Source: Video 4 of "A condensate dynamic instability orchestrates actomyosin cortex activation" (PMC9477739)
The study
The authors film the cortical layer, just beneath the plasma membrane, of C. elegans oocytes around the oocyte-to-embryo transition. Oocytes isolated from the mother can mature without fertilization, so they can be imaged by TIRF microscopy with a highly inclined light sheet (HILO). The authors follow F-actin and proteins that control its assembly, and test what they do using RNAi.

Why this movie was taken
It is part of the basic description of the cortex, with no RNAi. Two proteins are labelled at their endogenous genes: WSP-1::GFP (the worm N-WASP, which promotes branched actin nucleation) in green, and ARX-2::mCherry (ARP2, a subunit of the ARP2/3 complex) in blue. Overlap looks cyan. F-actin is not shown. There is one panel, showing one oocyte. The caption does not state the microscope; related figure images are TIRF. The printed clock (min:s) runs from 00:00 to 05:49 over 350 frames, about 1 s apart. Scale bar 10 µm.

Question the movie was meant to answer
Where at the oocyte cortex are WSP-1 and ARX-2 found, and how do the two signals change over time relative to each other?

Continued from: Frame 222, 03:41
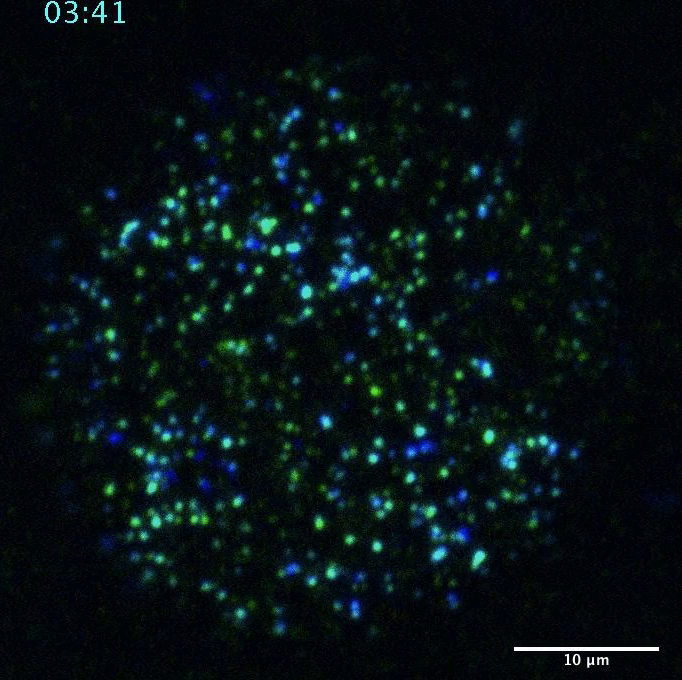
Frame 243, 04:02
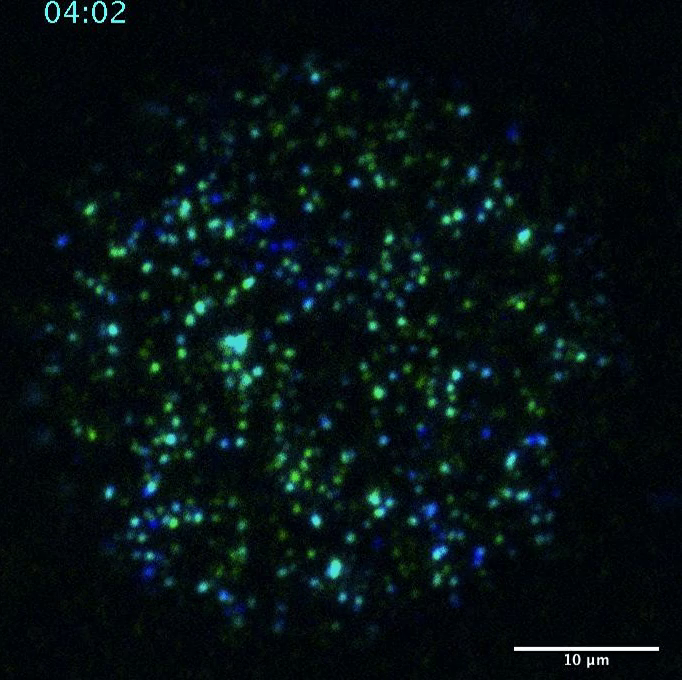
The oocyte's slow-starting sites can still commit to full growth. The faint WSP-1 patch left of the centre, which had gathered since about 03:26, takes up ARX-2 progressively from about 03:40 and is a bright, mixed cluster nearly 2 µm across by 03:55 to 04:02. It has not lost WSP-1 after some 35 s, whereas the isolated punctum had already switched within about 20 s. Much of the variability probably lies in how long WSP-1 waits before enough accumulates to drive ARP2/3 recruitment. From 03:48, WSP-1-rich puncta also gather just below this cluster, and some become mixed by 04:02, through local spread of a membrane signal or separate starts.

About 8 µm away, above and left of the centre, a large punctum holding both proteins and the pair just below it lose WSP-1 between about 03:47 and 04:00, leaving ARX-2 remnants. The lobed cluster above the centre finishes its cycle, its remaining lobes fading by about 03:58. Faint WSP-1-bearing puncta then occupy that area, while WSP-1-rich puncta gather below the centre, so initiation continues.

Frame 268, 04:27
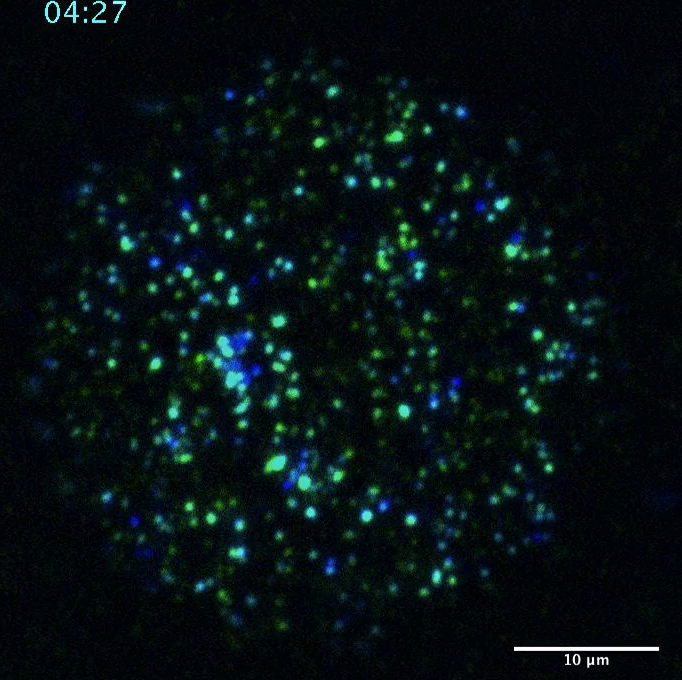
The oocyte's largest cortical clusters now age from the inside outward. Left of the centre, the slow-starting cluster joins the newly matured puncta just below it, forming a roughly 4 µm group. WSP-1 begins to fall in its upper interior at about 04:14. By 04:27 its middle and inner side are strongly ARX-2-rich, while lobes on the outer and lower edges still hold both proteins.

The WSP-1-rich group below gains ARX-2 and does much the same: by 04:19 to 04:27 its middle puncta are mainly ARX-2, while two flanking ones remain mixed and bright. Activation probably spreads outward, with inhibition following from the oldest part, as in N-WASP and actin waves of other cells. Separate sites started in that order would look similar, and the front travels only a few micrometres.

Near the right edge, a large punctum becomes ARX-2-rich by about 04:19, and a mixed punctum is bright directly below it by 04:27, again showing that inhibition stays local.

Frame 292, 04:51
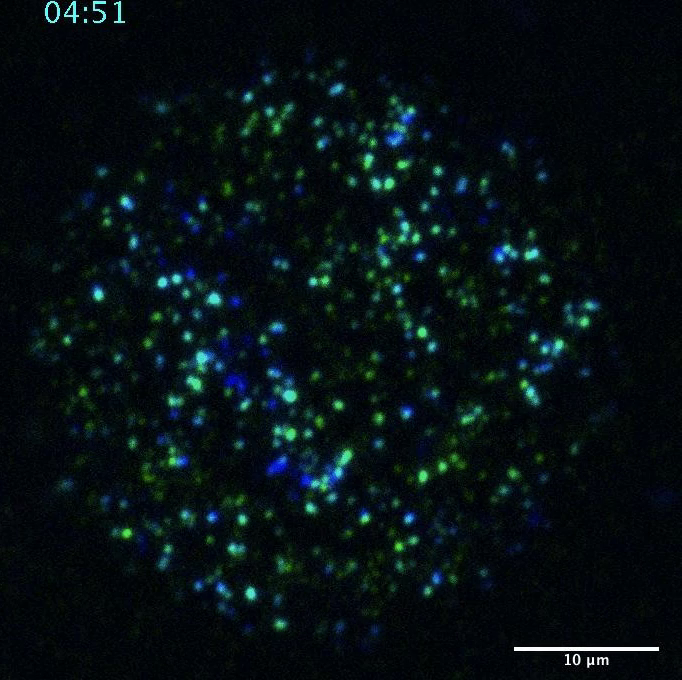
The oocyte's largest cluster finishes its inhibition while fresh activity gathers at its rim. Left of the centre, the outer lobes that were still mixed at 04:27 lose WSP-1 within about 8 s, leaving an almost purely ARX-2 core by 04:35 that thins to remnants by 04:51. WSP-1-rich puncta already gathering along its outer edge brighten and gain ARX-2 from about 04:39, while the core itself does not regain WSP-1. Used cortex may therefore be briefly refractory, even though cortex a micrometre or two away is permissive.

The lower group behaves similarly: its two flanking puncta become ARX-2-rich by about 04:43 to 04:47, as an arc of WSP-1-rich puncta matures on the side nearer the centre and then begins to turn ARX-2-rich. This supports short-range outward spread, though staggered starts remain possible.

Near the upper margin, a WSP-1-rich punctum passes through the mixed state and is mainly ARX-2 by 04:51, about 30 s after its WSP-1 began to build.

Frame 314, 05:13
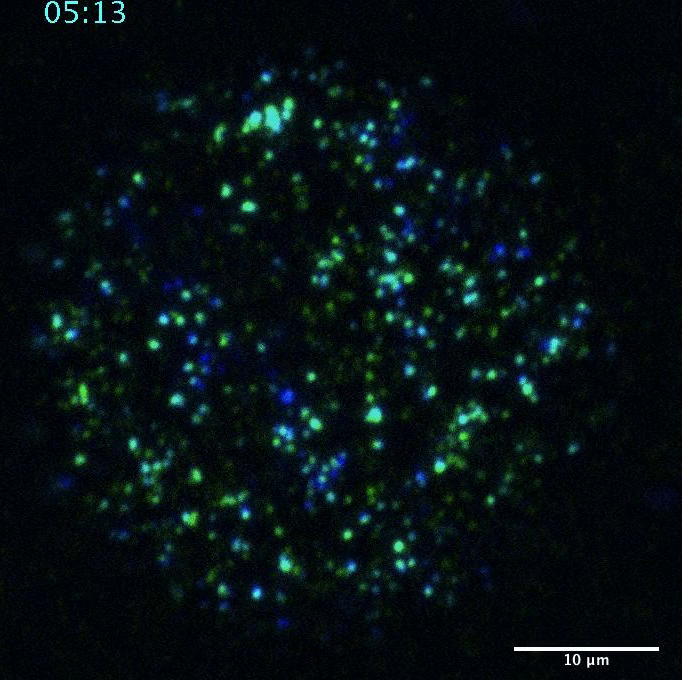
The oocyte turns a weak, WSP-1-rich patch into one of its largest branched-actin sites. Near the upper margin, left of the midline, separate WSP-1-rich puncta brighten from about 04:54 and gain ARX-2 from about 05:00, forming a roughly 3 µm mixed cluster by 05:13. Two WSP-1-rich puncta just below it mature at about the same time but stay separate. A regional signal may thus favour initiation while local density, or cooperative recruitment, decides which sites join.

Left of the centre, the rim puncta that followed the big cluster lose WSP-1 by about 04:58 to 05:02, so the outward activity is inhibited in its turn. The ARX-2 core fades by about 04:54, yet no bright WSP-1 puncta have refilled it by 05:13. Refractoriness may therefore outlast detectable ARX-2, but many other patches of this size also stay without WSP-1 for as long, so chance absence is possible.

The bright punctum on the inner side of that core shifts toward ARX-2 by about 05:06 and is mainly ARX-2 at 05:13.

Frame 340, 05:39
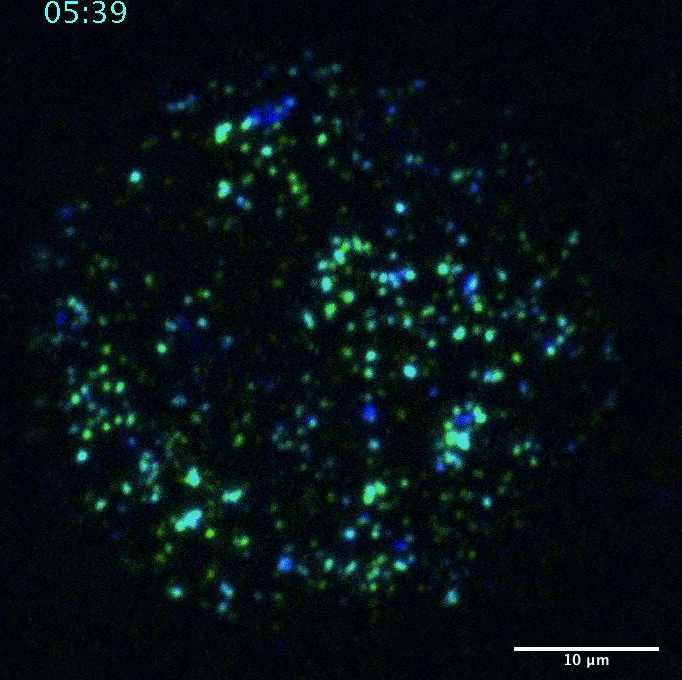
The oocyte's cortex now has a quiet patch left of the centre, extending above it, where earlier sites have finished, while new sites mature around it. There and just below the centre, ARX-2 remnants fade by about 05:30 and few bright WSP-1 puncta replace them by 05:39. This suggests refractoriness outlasting detectable ARX-2, although a regional drop in the activating signal would look similar.

Near the upper margin, the 3 µm cluster stays mixed until about 05:26, then loses most of its WSP-1 by 05:35 and becomes an ARX-2-rich core. The WSP-1-rich lobe at its outer left edge meanwhile gains ARX-2 and brightens, again consistent with outward activity followed by inhibition. Right of and below the centre, loose WSP-1-rich puncta condense into a mixed cluster by about 05:30; one upper portion is ARX-2-rich by 05:39 while its neighbours stay mixed.

The bright punctum between these regions, with only small neighbours, switches from mixed to mainly ARX-2 between 05:30 and 05:39, so a large cluster is not needed for inhibition.

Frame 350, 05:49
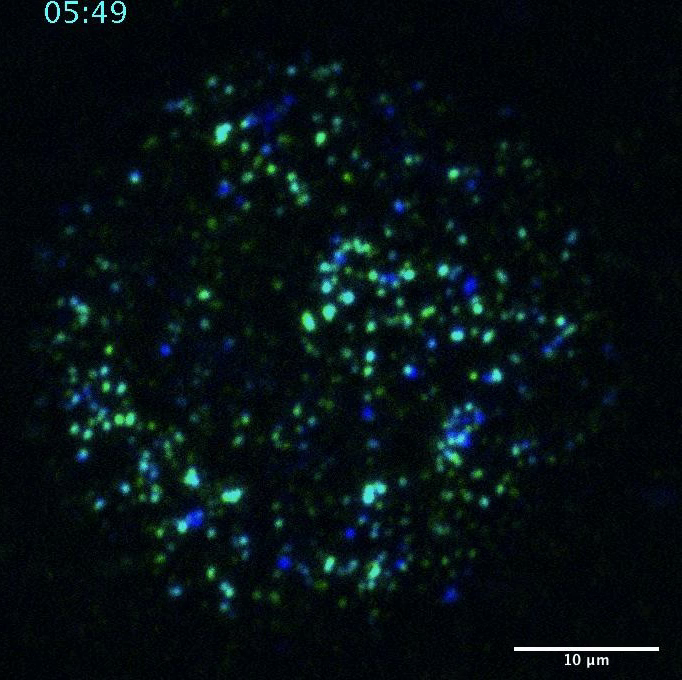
The oocyte's cortex is still cycling as the movie ends, with neighbouring sites at every step. Around the arc near the centre, WSP-1-rich puncta gain ARX-2 and become mixed by about 05:44 to 05:49, while one near its top is already losing WSP-1. The lower-left cluster switches from mixed to mainly ARX-2 by 05:46, and the cluster right of and below the centre follows through most of its body by 05:49. The ARX-2 core near the upper margin dims, but its outer lobe stays mixed, so inhibition has not yet reached it.

The quiet patch left of and above the centre shows only a few weak WSP-1-bearing puncta, so it remains uncertain whether it is refractory or lacks activating signal.

Over nearly six minutes, the order has held: WSP-1 gathers, ARX-2 joins, WSP-1 falls, then ARX-2 fades about 8 s later. A site typically lasts about 37 s at half height, but durations vary widely, and neither protein forms a continuous layer. Activator-driven branching followed by delayed local inhibition fits this best, and in reconstituted systems actin polymerization does oppose N-WASP condensation (PMC11648614), but testing it in the oocyte requires seeing or perturbing F-actin.

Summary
The oocyte builds branched actin machinery beneath its plasma membrane at about 230 to 320 short-lived sites at a time. WSP-1 gathers first, ARX-2 joins it, both grow, WSP-1 falls, and ARX-2 falls about 8 s later. In large sites WSP-1 also drops somewhat faster (about 7 s against 11 s). WSP-1 probably activates ARP2/3, whose branched network then feeds back to displace it, but F-actin is not shown, so that feedback is inferred. Two things support it from outside this movie: in the study's strong ARX-2 RNAi movie, WSP-1 sits in patches whose pattern hardly changes over 90 s, and in vitro actin polymerization opposes N-WASP condensation (PMC11648614).

From 00:00 to 01:00, small puncta cycle asynchronously and new starts nearly balance losses. Larger clusters then become more prominent. One left of the centre grows from a loose WSP-1-rich patch that gathers from about 02:10, is almost purely ARX-2 by about 02:50 and is a remnant at 02:59. Another gathers WSP-1 from about 03:26, takes up ARX-2 from about 03:40, then joins its neighbours in a roughly 4 µm group whose WSP-1 is lost by 04:35. By 05:49 activity is patchier, with a quiet region left of and above the centre, yet sites are still cycling. Neither protein has formed a continuous layer; a filament network between the puncta, as seen in the study's F-actin movie, would be invisible here.

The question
The movie answers the location and order clearly. WSP-1 and ARX-2 occupy discrete cortical puncta and clusters, overlapping for part of each site's life. Single frames (00:00, 01:00, 05:49) show mixed, WSP-1-rich and ARX-2-rich sites together; the order comes from following sites, especially 00:00–00:33, 02:10–02:59 and 03:19–03:41. Across 838 followed sites, WSP-1 peaks a median 5 s before ARX-2 (earlier in 74%) and falls to half 8 s before it (earlier in 88%). Sites last a median 37 s at half height, mostly 20 to 60 s, and brighter ones last longer. Crowding, with puncta about a micrometre apart, and display saturation of bright clusters blur these times, and faint early ARX-2 could be missed. The movie does not show what causes WSP-1 loss.

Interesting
1. Activity changes from evenly scattered puncta (00:00) to patches around a quiet region (05:49): site counts in neighbouring areas go from more even than chance to clearly clustered. A spot that has just finished regains bright WSP-1 about half as often as average for some 25 s, then recovers by about 50 s, so mild refractoriness exists but may be too short to explain the quiet region; a regional drop in activating signal could. I am fairly sure of the pattern, less of the cause; bleaching may lower brightness but would not readily leave bright neighbours. Imaging a phosphoinositide sensor alongside WSP-1, at varied illumination, would test it.

2. Some large clusters age from within: ARX-2-rich interiors have mixed outer lobes at 04:27, and an ARX-2 core has a mixed outer lobe at 05:49. In the 04:27 groups the interiors also started earlier. This could be outward activation followed by inhibition, though staggered neighbouring starts are possible. Composition is similar only among sites within about 4 µm, so any coordination is short-range. I am moderately sure. Radial kymographs compared with randomised start times would help.

3. Some WSP-1 patches stay faint for 10 s or more, then WSP-1 and ARX-2 climb together over the next 10 to 20 s (01:13–01:46; 03:26–03:55). This suggests a threshold, perhaps of WSP-1 density, as in N-WASP condensation on reconstituted membranes (PMC11648614), but it is tentative. Single-site traces under graded WSP-1 depletion should show whether ARX-2 onset occurs at a constant WSP-1 level.

